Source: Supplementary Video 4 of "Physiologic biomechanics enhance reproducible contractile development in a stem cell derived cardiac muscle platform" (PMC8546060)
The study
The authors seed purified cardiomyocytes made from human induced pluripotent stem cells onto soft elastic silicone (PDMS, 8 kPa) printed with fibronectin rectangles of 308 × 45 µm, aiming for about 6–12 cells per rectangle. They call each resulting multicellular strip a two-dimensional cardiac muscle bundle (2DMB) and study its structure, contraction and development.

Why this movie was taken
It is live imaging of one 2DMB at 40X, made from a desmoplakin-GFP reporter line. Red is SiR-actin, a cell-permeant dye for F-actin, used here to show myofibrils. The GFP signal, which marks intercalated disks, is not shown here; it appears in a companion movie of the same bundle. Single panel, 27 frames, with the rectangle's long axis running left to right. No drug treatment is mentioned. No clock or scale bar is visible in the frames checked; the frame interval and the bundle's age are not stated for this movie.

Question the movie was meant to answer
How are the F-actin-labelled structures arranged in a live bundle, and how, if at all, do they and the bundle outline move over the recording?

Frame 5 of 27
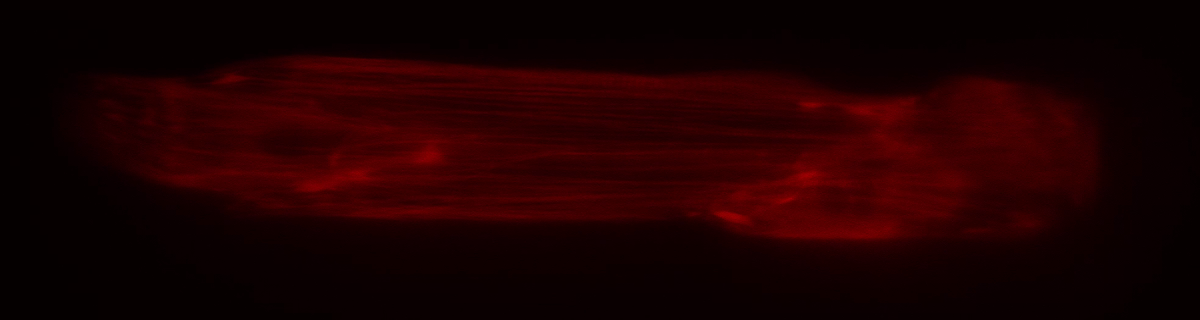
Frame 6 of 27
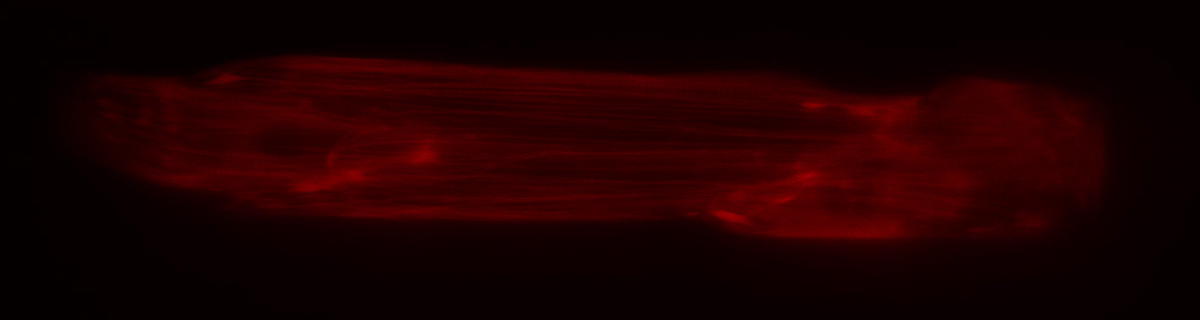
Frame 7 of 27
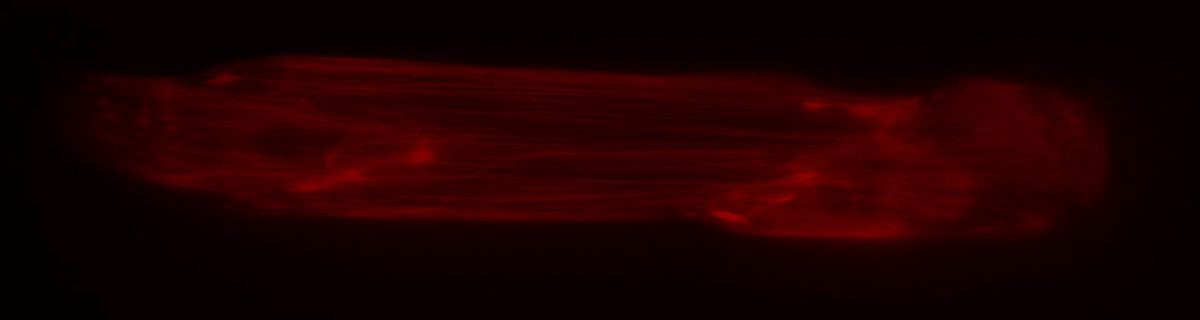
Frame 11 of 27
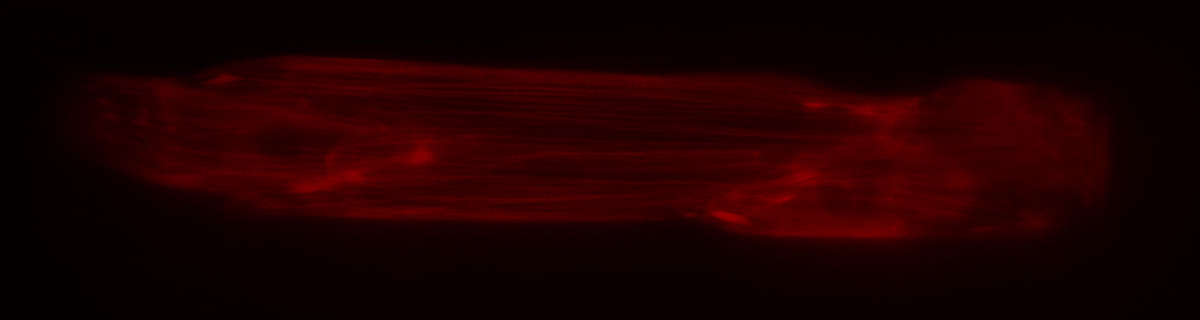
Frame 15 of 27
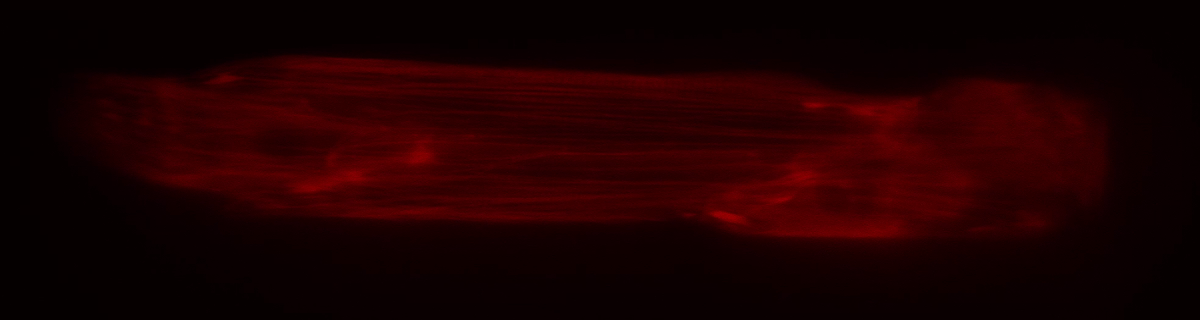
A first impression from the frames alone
A junction-like structure is stretched beyond its resting length on every recorded beat, during relaxation and not during contraction. Seen: this structure shortens early in the beat. Around frames 5 and 20 its outer part has moved outward while its inner tip is still carried toward the faint end, so it is slightly longer than in the pauses. It returns to resting length by about frames 7 and 22. Earlier notes report desmoplakin concentrated along it in the companion movie. Inference: the region probably meets its largest tensile strain in early relaxation, from neighbours that let go late. Repeated lengthening of this kind could load the intercalated disk and nearby sarcomeres, and might relate to why actin is so dense here. That link is a guess.

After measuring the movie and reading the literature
Heart cell tip overstretched while its neighbour still contracts
In one strip of beating stem-cell-derived heart cells, the tip of the left cell was briefly 2–4% longer than its resting length on all four recorded beats, at a time when that cell had largely relaxed and the right end was still contracted.

What cannot be tested comes first: no force, calcium or depth was recorded, so a neighbour's pull is inferred, and a depth effect at the blurred cell apex stays open.

The left end of this bundle is a wedge-shaped cell whose two borders, marked by desmoplakin-GFP in the companion movie, converge on an apex near x=412–422. The first reader's oblique actin structure runs along the lower border, from a bright plaque to this apex.

The reported overshoot is present. In actin the structure shortens by 8–9 px early in the beat, then exceeds its pause length by 2–3 px at frames 5 and 20–21, against jitter of 0.03–0.18 px. Tracking settings do not change this. The desmoplakin movie of the same bundle gives 4.8 and 3.9 px. That is 4 of 4 beats, but one structure in one bundle. Most nearby rows do not show it.

Cells in this bundle are out of step. The left cell has only 4–17% of its shortening left at frames 5 and 20, when the right end still holds 80–92%. The apex moves with the late side. The simplest reading is that a relaxed cell tip is drawn out by neighbours that let go late, as the first reader proposed.

Several measurements narrow that claim. The bright actin/desmoplakin plaque hardly lengthens (at most 0.4 px); the sparser length between plaque and apex does, in both channels. This gives no support to overshoot as the reason for actin enrichment. The wedge's upper border overshoots too, so the unit is the cell tip. Other segments further right also overshoot, some in only one channel, and two tested segments near the wedge do not. I had expected the segment right of the apex to alternate cleanly with the tip; it does so in one GFP pair, weakly in actin, and hardly along the midline. A second bundle in brightfield shows regions out of phase but no clear overshoot. In unpatterned cells the same approach finds stretch in 45 of 73 pairs, the largest around peak contraction, which agrees with the paper's own remark and shows the method can detect stretch.

The paper does not describe this event. It uses these movies for alignment and calls bundles symmetric and homogeneous (figures). The nearest published result is in mouse heart, where the authors consider the relaxing cell stretched by the next one; late overextension of single sarcomeres is also known. What is left is a small new case: a measured stretch past rest at one cell tip, sparing the dense plaque.

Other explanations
1. Landmark jitter, <3%: the overshoot exceeds 10 pause SDs, is stable over 18 settings, and appears on 4 of 4 beats in two channels.

2. Tilt or depth change at the blurred apex, about 15%; the decisive test (z-stack) cannot be run. For: diffuse halo; actin R width rises slightly (sx about 7.5 to 7.7) at f4/f19; GFP sharpness falls during motion, partly explained by exposure smear. Against: brightness flat in actin, GFP spot width 4.9–5.3 throughout, discrete puncta show it, and the apex lags rather than following in phase.

3. Rolling shutter or smear, <3%: the other rows do not show it.

4. Passive elastic or viscous lag of the apex without a neighbour's pull, about 7%: not excluded by displacement data alone.

5. Stretch of the actin-dense plaque itself, explaining its enrichment: not supported. The plaque lengthens by at most 0.3–0.4 px in 2 channels.

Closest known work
Nearest: PMC7153594 (opened, passages). In beating mouse heart the intercalated disc moves toward one contracting cell and then the next, and the authors consider the relaxing Cell 1 stretched by Cell 2. Same: out-of-phase serial cells. Differs: in vivo, membrane dye, disc shape and cell width. Left as new: a length measurement past rest, localized to the sparse part of a desmoplakin-bordered cell tip in a patterned human bundle.

PMC13574337 (opened, passages): sarcomeres in single micropatterned iPSC cardiomyocytes overextend, often late in contraction. Differs: single sarcomeres within one cell; whole myofibrils did not exceed rest.

PMC8393947 (opened, passages): early lengthening and late shortening of imbalanced heart segments; organ scale.

PMC8546060 (source, opened): neighbour-driven stretch in unpatterned cells, which our control measurement also finds, but around peak contraction.

PMC6290003, PMC12514153 (abstracts only): desmoplakin tension; background.

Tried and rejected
Strict alternation with the next segment to the right: clear for one GFP landmark (2 beats), weaker in actin, and nearly absent along the midline, so dropped as a headline. Claim that the apex is unique: rejected; 10 of 115 actin and 19 of 117 GFP landmark pairs lengthen by more than 1% on both beats, several elsewhere. Video 3: a first pass matched poorly; frame-to-frame tracking matched better and gave no clear overshoot. A first main-movie run clipped its search range and was replaced. A first Video 6 run ran out of memory and was redone. Individual dense-grid points mistrack on smooth fibres, so only row patterns were used.

